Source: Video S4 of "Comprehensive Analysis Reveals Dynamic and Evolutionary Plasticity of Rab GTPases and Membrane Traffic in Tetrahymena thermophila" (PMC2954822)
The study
The authors catalogue the Rab proteins of this single-celled organism, small GTPases that regulate membrane traffic. They tag most of them one by one with GFP and image them in living, immobilized cells to find where each is located.

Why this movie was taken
It follows one of these proteins, TtRabD20, over time. The only colour is green: TtRabD20 fused to monomeric GFP, expressed from a cadmium-inducible promoter, generally for about 2 h in S medium at room temperature. No second marker is shown. Frames were collected at 1 per second and play at 10 times that rate; 200 frames would be about 200 s if none were dropped. There is no printed clock or scale bar; cells are roughly 50 by 20 µm. The cell's anterior and posterior are not labelled.

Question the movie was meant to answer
Which structures carry GFP-tagged RabD20, and how do their position, shape and brightness change over time?

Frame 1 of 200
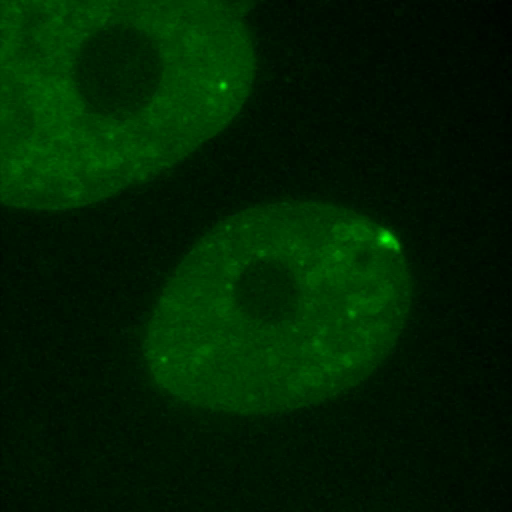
Tetrahymena is a single cell that runs many membrane routes at once: it engulfs food at an oral apparatus, digests it in phagosomes, expels waste at a cytoproct and pumps out water through a contractile vacuole. Rab GTPases help give these compartments their identity. In general, a GTP-bound Rab sits on a membrane by its lipid tail and recruits tethers, motors and fusion factors, while the GDP-bound form can be extracted into the cytosol. The movie asks which membranes hold RabD20, and whether they travel, change shape, or gain and lose it.

At the start, RabD20 is split between a diffuse pool, probably cytosolic, and a few membrane sites. The fusion fills the cytoplasm but is largely excluded from a large round body in each cell, most likely the macronucleus. In the complete cell, it is most concentrated in a wedge a few micrometres long against the cortex near one end, beside a small unlabelled space that may be a vacuole. This is probably the cytoproct: in the preceding movie of the same cell, a RabD20-ringed phagosome collapsed onto this patch of cortex and left such a wedge, so the wedge is probably phagosome membrane left after egestion. In Tetrahymena the cytoproct and contractile vacuole pores both lie near the posterior end (PMC10565251), which would make this the posterior. Fainter round bodies lie nearby, and small puncta, probably vesicles, are scattered through the cytoplasm; the neighbour has one prominent punctum. Induced expression may enlarge the diffuse pool.

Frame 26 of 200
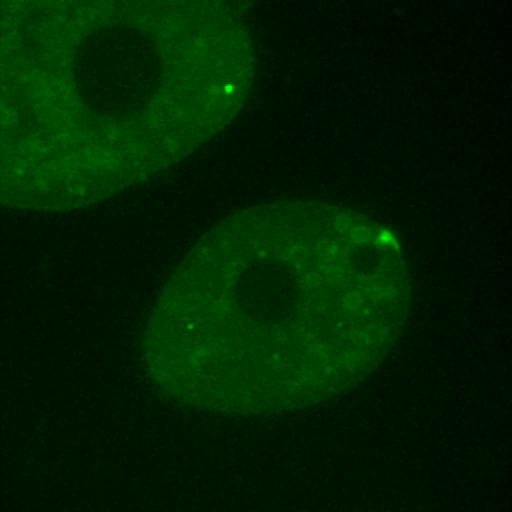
The complete cell is probably filling its contractile vacuole. The unlabelled space beside the RabD20 wedge enlarges steadily over about 25 s, from roughly 3 to 5 µm across and nearly round, as expected if pumped-in water is collecting in a bladder near the cortex. This strengthens the vacuole reading, though a vacuole drifting into the focal plane would look similar until it discharges.

RabD20 does not outline the swelling bladder. It stays in the wedge at the cortex, which becomes slightly more compact as the thin end lying along the cortex begins to dim. That fits phagosome membrane being retained at the cytoproct and slowly gathered in, rather than membrane belonging to the vacuole.

Several faint patches resolve into round bodies a few micrometres wide, some rimmed, carrying a little RabD20. They may be vesicles forming from recovered membrane, or endosomes. They shift among themselves without lasting contact with the wedge. Small puncta move between sampled moments too quickly to track individually, whereas the neighbour's large punctum creeps about a micrometre toward its cortex, dimming to about half and then recovering, probably by moving through focus.

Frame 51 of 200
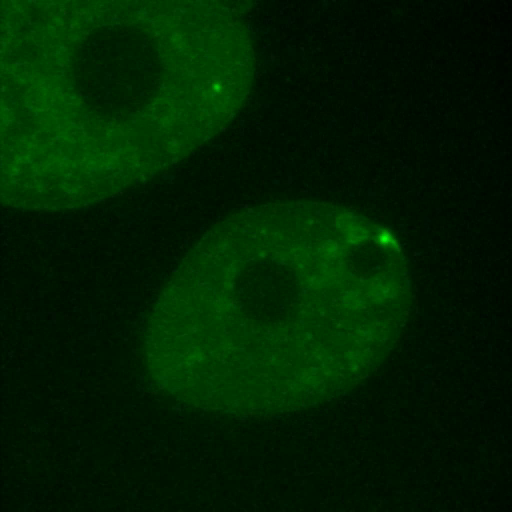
The contractile vacuole is probably still filling: its unlabelled lumen widens steadily from about 5 to just over 6 µm, roughly doubling its volume if near-spherical. As it swells it loses some roundness and presses up to the RabD20 wedge. Nearly 50 s of continuous growth makes drift through focus less likely, but no discharge has occurred yet. RabD20 still does not spread around the bladder, so its recruitment does not simply follow filling.

The wedge is being remodelled while it holds its cortical position. Its inner part rounds into a compact spot, and the end lying along the cortex narrows and dims. RabD20 membrane is probably being drawn together at the cytoproct; pressure from the growing bladder could also shape it.

Two rimmed, faintly labelled bodies beside the wedge press together, and look like one elongated compartment midway. The nearer one comes almost into contact with the wedge for several seconds, then withdraws about a micrometre. This suggests flexible compartments jostling in crowded cytoplasm rather than fusing, with no clear delivery of RabD20.

The neighbour's large punctum reverses course, moving about 2 µm inward and dimming, so its earlier approach to the cortex was not committed docking. The dimming could be focus or loss of RabD20.

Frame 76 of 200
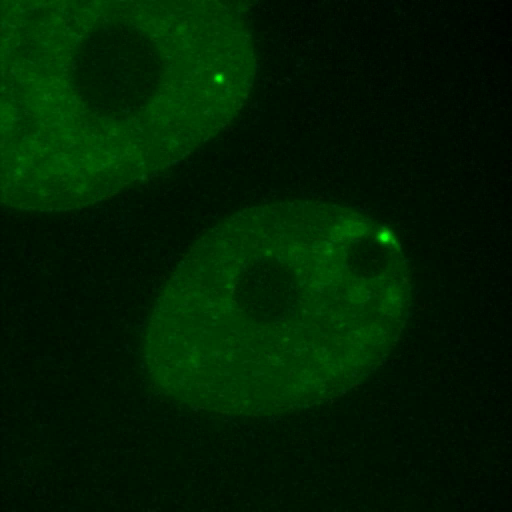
The contractile vacuole keeps filling, but more slowly in diameter, from a little over 6 to about 7 µm by 71 s, and then levels off without discharging. It may now be near its full volume. Its membrane still shows no RabD20 rim.

RabD20 at the cytoproct goes on consolidating. Its bright part is now a nearly round spot, and the thin tail along the cortex beside the vacuole is fainter than before. RabD20 membrane is probably gathering into the spot, or the filled bladder may be squeezing it into a smaller space. The neighbour's punctum fades strongly and then brightens again, which makes lasting RabD20 loss an unlikely cause of its dimming; it still wanders by only a micrometre or two.

One rimmed body, probably a vesicle forming near the site, moves about 1 µm until it nearly touches the spot for several seconds, then retreats about as far and presses against its partner again. Its rim becomes easier to see. This is a second passing encounter, with no visible fusion or delivery of RabD20.

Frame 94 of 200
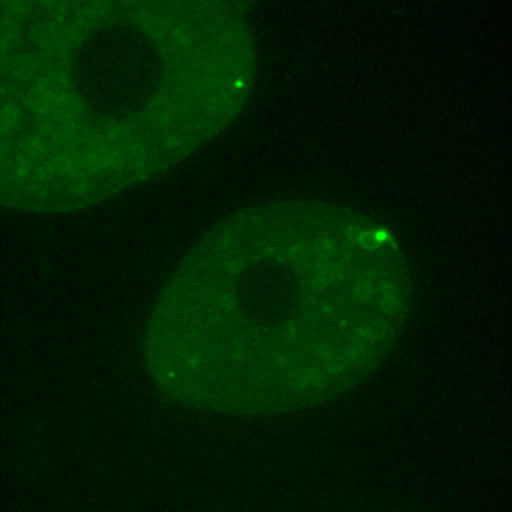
The contractile vacuole has discharged. Its lumen, about 7 µm wide, shrinks slightly for a second or two and then vanishes in a single second at about 79 s, after more than a minute of slow filling; cytoplasm with faintly labelled bodies moves into the space. Such abrupt collapse fits expulsion through a cortical pore, not drift in focus. RabD20 shows no burst on the bladder, and the cytoproct spot stays compact with its tail once the pressure is relieved, so squeezing by the full vacuole does not explain that shape.

As the bladder empties, a rimmed body is carried toward the spot, touches it within about 5 s and this time stays. Over the next 10–15 s its rim sharpens and brightens by about a quarter, including the side away from the spot, so it has probably gained RabD20, from the spot or the cytosol, though better focus could contribute. Meanwhile the tail along the cortex keeps fading, which would fit RabD20 or membrane being retrieved from the cytoproct. Body and spot now overlap, but both remain distinct.

The neighbour's punctum briefly vanishes, probably leaving focus, then reappears about 3 µm nearer the cortex and lingers without merging.

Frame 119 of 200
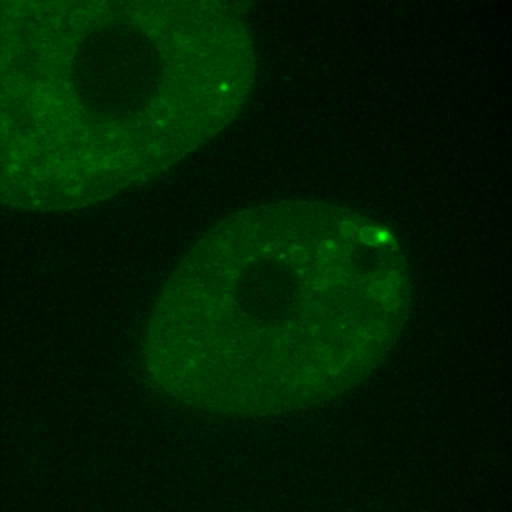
The contractile vacuole is refilling: after about 20 s with no visible bladder, an unlabelled lumen appears where the last one collapsed and widens to about 5 µm, with most of the visible growth in its first 15 s. Collapse followed by regrowth at the same cortical site is strong evidence for a contractile vacuole. RabD20 still forms no rim around it, even at this early stage, so any role in the cycle does not require obvious enrichment on the bladder.

The rimmed body stays against the RabD20 spot for the whole interval. It stretches along the cortex partway through, then shortens again, so its membrane is flexible; because it shortens while the vacuole keeps growing, steady pressure from the bladder does not explain the stretch. Their signals look continuous at the contact, which fits stable docking, perhaps with partial fusion. The body neither empties nor merges away, so this is not egestion; gradual RabD20 gain on a vesicle at the cytoproct is more likely, by recruitment or by retrieval of old phagosome membrane.

The neighbour's punctum lingers near the cortex, then moves inward by about 2 µm and dims, again without merging.

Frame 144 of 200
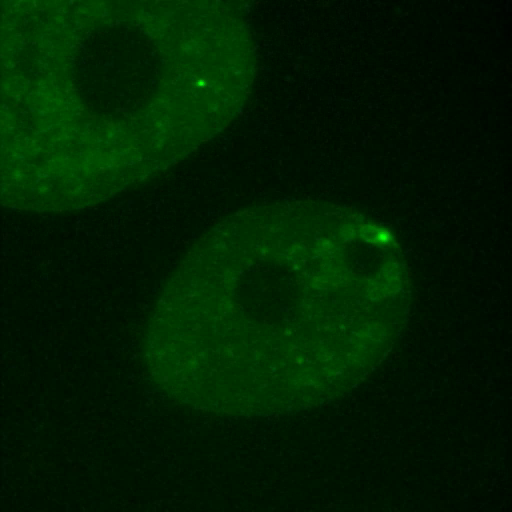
The contractile vacuole is filling for a second cycle, its unlabelled lumen widening from about 5 to a little over 6 µm with no discharge. Growth is slower in diameter than early in the refill, although a larger sphere needs more water for each added micrometre. RabD20 still forms no rim around it.

The docked body keeps its place against the RabD20 spot, now for about 60 s and through most of a refill. It retains a distinct rim around a dimmer lumen, favouring stable tethering over full fusion; a narrow connection would be unresolved. The spot swells and brightens for about 10 s midway, then falls back within a few seconds. The neighbour's punctum also brightens but stays bright after the spot has faded, and other structures do not sharpen and blur with the spot, so a brief rise in RabD20 membrane at the cytoproct is as plausible as focus.

A second, fainter body pulls a few micrometres away from the docked one, then returns to its side, while small bright puncta, probably vesicles, appear on or beside it. Such bodies thus differ in how firmly they are held, perhaps reflecting direct attachment to the spot.

The neighbour's punctum first swings back toward the cortex, then travels about 4–5 µm inward, further weakening any idea of committed delivery to the cortex.

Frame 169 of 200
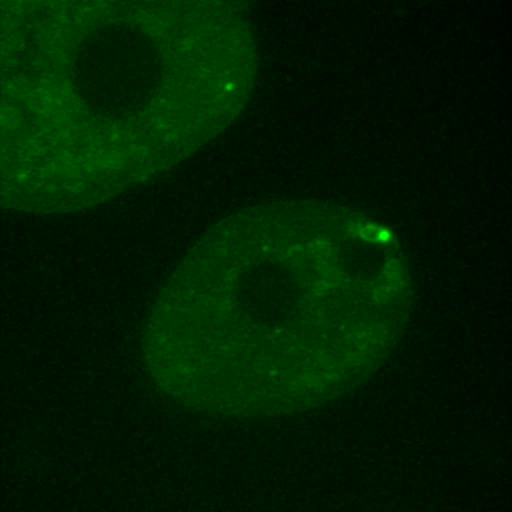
The contractile vacuole is nearing the end of its second filling. Its unlabelled lumen widens to about 7 µm, the size at which it discharged before, roughly 90 s after that collapse. It has not emptied yet, and its membrane still has no RabD20 rim.

The cytoproct spot becomes brighter through the interval although the diffuse pool slowly bleaches, and the tail that once ran along the cortex is now almost gone. The docked body's rim also strengthens. RabD20 membrane is probably still accumulating or compacting here, drawn partly from the tail; because the spot is close to the brightest level the recording can show, its true rise could be larger. A lasting focus shift cannot be excluded, but overall cell detail changes little. The docked body keeps its rim and darker lumen beside the spot, so full fusion has not followed. Its fainter partner loses its outline late, with no visible delivery.

The neighbour's punctum is nearly still, then moves back about 5 µm toward the cortex, covering most of that distance in about 4 s and dimming on the way. Such a burst fits motor transport or cytoplasmic flow better than slow diffusion.

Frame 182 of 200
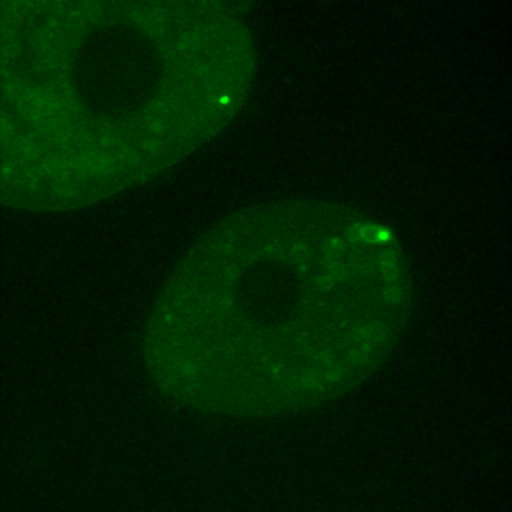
The contractile vacuole discharges a second time, about 102 s after the first, completing one full cycle of expulsion and refilling. Its lumen holds at about 7 µm, narrows slightly by frame 180, has lost most of its area a second later and is gone by 182. Collapse from a similar size at the same site suggests a regular pump emptying near a set volume; the preceding movie of this cell shows two collapses about 99 s apart.

RabD20 again shows no burst on the collapsing membrane. The cytoproct spot stays round and bright after the bladder empties, so pressure from the full vacuole is not what keeps it compact.

The docked body tilts and stretches just before the collapse, then shortens back along the cortex with its rim and dim lumen intact. A small bright punctum, probably a vesicle or a patch of RabD20 membrane, rides along its outer edge toward the end away from the spot and is lost from there as the bladder empties, so membrane around the body is active even while it stays tethered. The body has now stayed on the spot for nearly 100 s, favouring firm tethering without complete fusion. Its fainter partner is visible beside it again.

The neighbour's punctum brightens and drifts about 2 µm, roughly parallel to the cortex, without merging.

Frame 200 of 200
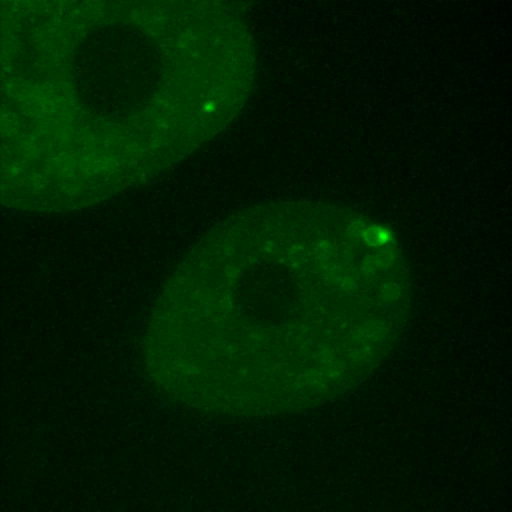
The docked body relaxes from an elongated to a nearly round shape within about 10 s of the discharge, while staying firmly on the cytoproct's RabD20 spot. The filled vacuole may have been squeezing or stretching it, although some elongation outlasts the collapse by several seconds and the body could be rotating. Its rim, now brighter relative to the cytoplasm than at any earlier time, still encloses a dimmer lumen after nearly two minutes of contact, so it has kept gaining RabD20 without full fusion. The fainter partner again separates slightly and returns.

The contractile vacuole shows no distinct new lumen about 18 s after discharge, and small rimmed bodies occupy its space. This is not a delay, because the previous refill also took about 20 s to become visible.

The neighbour's punctum pauses near the cortex, then moves about 4 µm in 5 s, mostly along the cortex and partly inward, and dims at the end.

Overall, RabD20 marks a stable cortical site, probably the cytoproct, a tethered compartment that becomes more strongly labelled, and mobile vesicles, but not visibly the bladder. This fits gradual recruitment of RabD20, or its retrieval from spent phagosome membrane, onto vesicles at the exit site; one colour cannot separate the two.

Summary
Tetrahymena expels spent phagosomes at its cytoproct and pumps water out through a contractile vacuole. In the complete cell, RabD20 is divided between a diffuse, probably cytosolic pool and membranes: a fixed cortical site near one end, faint rimmed bodies and small puncta. The site is probably the cytoproct: in the preceding movie of the same cell, a RabD20-ringed phagosome collapsed onto it and left a wedge of labelled membrane.

Over the movie this membrane is remodelled. The wedge rounds into a compact spot, mostly in the first 50–75 s, while its tail along the cortex fades and is almost gone by 169 s. A rimmed body that had twice approached and retreated settles against the spot within about 5 s of the first vacuole discharge and remains to the end. Its rim brightens as the diffuse pool bleaches, and it never visibly empties or fuses completely.

The unlabelled vacuole beside the site fills from about 3 to 7 µm in about 70 s and collapses at 79 s. It is visible again after about 20 s, refills, and collapses at 181–182 s, a cycle of about 102 s. RabD20 forms no visible rim around it in any phase. The neighbouring cell's large punctum moves back and forth, approaching the cortex repeatedly without merging.

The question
The movie answers much of this. RabD20 visibly marks a stable cortical site, rimmed bodies a few micrometres wide and mobile puncta. The site keeps its position but changes from wedge (frames 1 and 26) to rounded spot with a tail (76) and then a spot with an attached body and little tail (169, 200). That body stretches at times and is nearly round at the end (200). The bladder is unlabelled when filling (51, 119) and nearly full (169).

RabD20 brightness rises gradually at the spot and on the body's rim, relative to the cytoplasm. The spot is near the recording's ceiling, and focus could contribute, so the amount is uncertain. This fits gradual recruitment or retrieval of RabD20 onto vesicles at the exit site after egestion. Without a second marker, the movie cannot say whether the RabD20 comes from old phagosome membrane or from the cytosol, or what the rimmed bodies contain.

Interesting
1. A body that gains RabD20 at the exit site. Contact began within about 5 s of the first discharge and lasted nearly two minutes while the rim brightened, suggesting tethering, perhaps made possible by the space freed. In the preceding movie a phagosome collapsed onto the site within about a second of a vacuole discharge, so the two exits may interact mechanically. I am fairly sure of the contact, unsure of the cause. Feed cells fluorescent particles or endocytic dye, image in three dimensions, and photobleach the rim or the spot to see whether RabD20 comes from one or the cytosol.

2. A wedge that gathers into a spot. The tail fades as the spot rounds and brightens, and the shape survives both discharges, so vacuole pressure alone does not hold it. I am confident of the shape and tail loss, less so of how much RabD20 accumulates. Follow many egestions at different osmolarities with vacuole and cytoproct markers; in Tetrahymena both structures lie near the posterior end (PMC10565251), so position alone cannot separate them.

3. A punctum that shuttles without docking. The neighbour's large punctum reverses repeatedly and moves about 5 µm outward, mostly in 4 s, before frame 169. This suggests motor transport or cytoplasmic flow. I am confident of the reversals, unsure of the mechanism. Track it in three dimensions, with and without microtubule or actin inhibitors, alongside inert particles.

